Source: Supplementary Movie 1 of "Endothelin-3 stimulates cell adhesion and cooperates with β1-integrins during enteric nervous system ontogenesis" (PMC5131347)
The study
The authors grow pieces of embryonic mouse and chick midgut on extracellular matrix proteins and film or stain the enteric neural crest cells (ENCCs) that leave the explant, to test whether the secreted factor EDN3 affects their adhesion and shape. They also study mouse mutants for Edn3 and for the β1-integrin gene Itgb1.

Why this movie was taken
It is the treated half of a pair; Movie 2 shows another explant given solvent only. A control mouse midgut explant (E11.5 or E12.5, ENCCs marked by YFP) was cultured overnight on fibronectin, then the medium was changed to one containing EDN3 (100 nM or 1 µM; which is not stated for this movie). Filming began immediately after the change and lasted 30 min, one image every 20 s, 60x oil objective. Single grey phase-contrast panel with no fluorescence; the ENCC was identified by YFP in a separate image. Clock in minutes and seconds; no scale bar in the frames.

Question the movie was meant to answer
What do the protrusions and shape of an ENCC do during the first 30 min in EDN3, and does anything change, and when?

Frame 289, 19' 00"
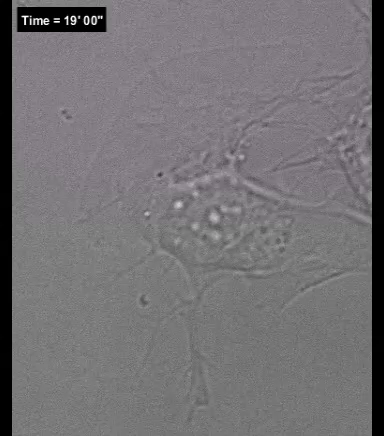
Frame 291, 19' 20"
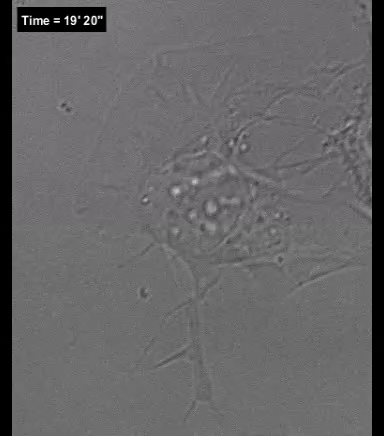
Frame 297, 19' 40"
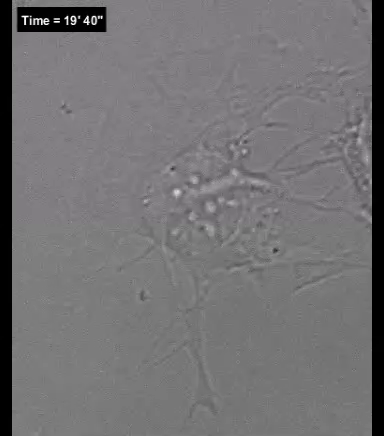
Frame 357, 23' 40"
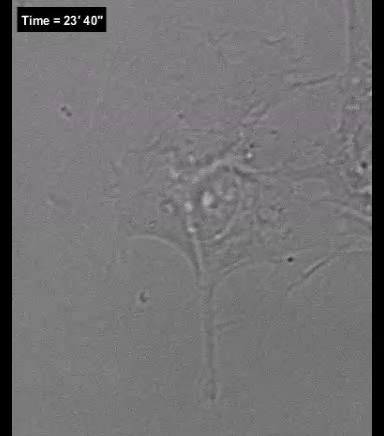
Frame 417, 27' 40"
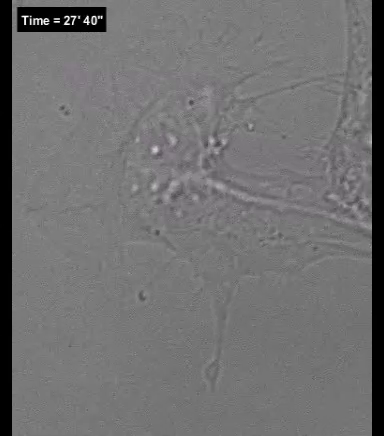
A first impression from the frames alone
A strand seems to cross the cell body, linking the rear process to the side process and dividing the nuclear spots. Seen: from about 19 min 40 s a thick ridge continuous with the rear process runs across the body between bright spots that previously lay on one side of it. Near 22 min it lines up with the cord of the side process. At 23 min to 23 min 40 s a second curved strand runs behind the spots. The cord tilts and fades as the nuclear region moves away from it. Inference: a supracellular-looking actomyosin cable or membrane fold may carry tension between two distant anchors and indent the nucleus. A process of the neighbour lying over the cell, or focus change, could also produce it.

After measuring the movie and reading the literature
A pre-existing ridge shifts across one cell's nucleus
In one gut nerve-precursor cell a bright ridge shifts across the spots of the nucleus about 19 minutes into filming, but a similar ridge already crossed this cell before the drug was added, and no link to the side process or sideways squeezing of the nucleus could be detected.

What cannot be tested comes first: there is no membrane, actin or nuclear-envelope label and only one focal plane, so the ridge's owner, composition, tension and height are unknown. All statements concern one cell and one crossing.

The first reader saw a strand cross the cell from 19 min 40 s, dividing the nuclear spots, and suggested a cable pulling between the rear and side processes and denting the nucleus.

The crossing is real. Until about 19 min a thick ridge, running into the rear process at a beaded node, borders the upper side of the spots. A fitted line puts upper spot B 11-14 px below the ridge in three images, then 4, 14 and 24 px above it in the next three; spots A and B stay above in 11 of 11 images from 291 to 341. Ridge and spots move in opposite directions. The largest single step falls on an image that is 10% darker, so a refocus may exaggerate it, but two further steps follow at normal brightness.

The interpretation fails where it can be tested. In 8 of 8 frames the gap between the ridge and the side cord scores like random paths, while the visible cord scores near the top. Spots on opposite sides of the ridge do not come closer; late in the movie they move apart, which could be nuclear stretching. The 'second strand' is present around the crossing already and curves round the spots, so it is probably the nuclear margin.

The paper's figures matter most. Figure S4a, before filming, shows a strand along the lower edge of the spots. Figure 2b shows, two minutes before EDN3, a ridge across the body with spots on both sides, and ridges elsewhere at -1 and 0 min. The text passages read do not mention it. The solvent cell has a thinner ridge on its upper nuclear margin in 4 of 4 panels, without a clear crossing; one cell per condition cannot link the crossing to EDN3.

Most likely (about 50%) this is a fold or shoulder of the cell's own surface that shifts over a moving nucleus. A neighbour's process is the main rival (about 30%), since the strand starts where a refractile neighbour joins and both cells carry YFP. Dorsal actin cables known in fibroblasts and indenting actin caps remain possible but unlabelled here; EDN3 does raise contractility in these cells. Two-colour membranes, LifeAct and z-stacks would decide. Interest is low.

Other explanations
(a) Process or margin of the neighbouring ENCC over or under the cell, ~30%. For: in Fig. S4a the strand begins where a refractile neighbour with its own spots meets this cell. Against: no separate YFP strand over the body, but both cells are YFP+ and widefield, so weak.
(b) Dorsal actomyosin cable (TAN-line or actin-cap type), ~13%. For: ridge and spots move oppositely, late stretch. Against: very thick and refractile, ridge passes over spots rather than carrying them, no label.
(c) One tense cable joining rear and side anchors, ~3%. Against: 8 of 8 frames no detectable link; bent course.
(d) Focus or illumination alone, ~4%. For: dark image at the largest step. Against: two further steps at normal brightness and persistence in all later images.

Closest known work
Nearest: PMC5131347 (source, opened): Fig. 2b and S4a show a ridge in this cell before EDN3. Left as new: only that it changes side of the spots at ~19 min.
PMC9120458 (opened) and PMC8043254 (opened): dorsal actin cables in wound-edge fibroblasts flow rearward, couple to the nucleus by TAN lines and move it. Same: linear structure over a moving nucleus. Differs: labelled actin; cables carry the nucleus, whereas this ridge slides past the spots.
PMC5730574 (opened): actin-cap fibres indent lamin A/C after 60 min stretch. Differs: stretched MEFs, stained lamina.
PMC12876838 (opened): EDN3 drives Ca2+ activity, contractility and traction in mouse ENCCs; 79 of 102 transients went with abrupt nuclear speed changes. Same cells and ligand; no ridge in passages read.
PMC11507850 (listing only): review of dorsal ruffles, a lead only.

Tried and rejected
Link to the side cord: no better than control paths in 8 of 8 frames, cord as positive control 8 of 8. Lateral pinching: none. Onset caused by EDN3: not supported, ridge precedes it. Focus alone: unlikely, though the largest step is on the dark image. Automatic line count Movie 1 vs 2: missed obvious ridges, discarded. Debris tracking before about frame 157 was unreliable (low correlation) and is not used.

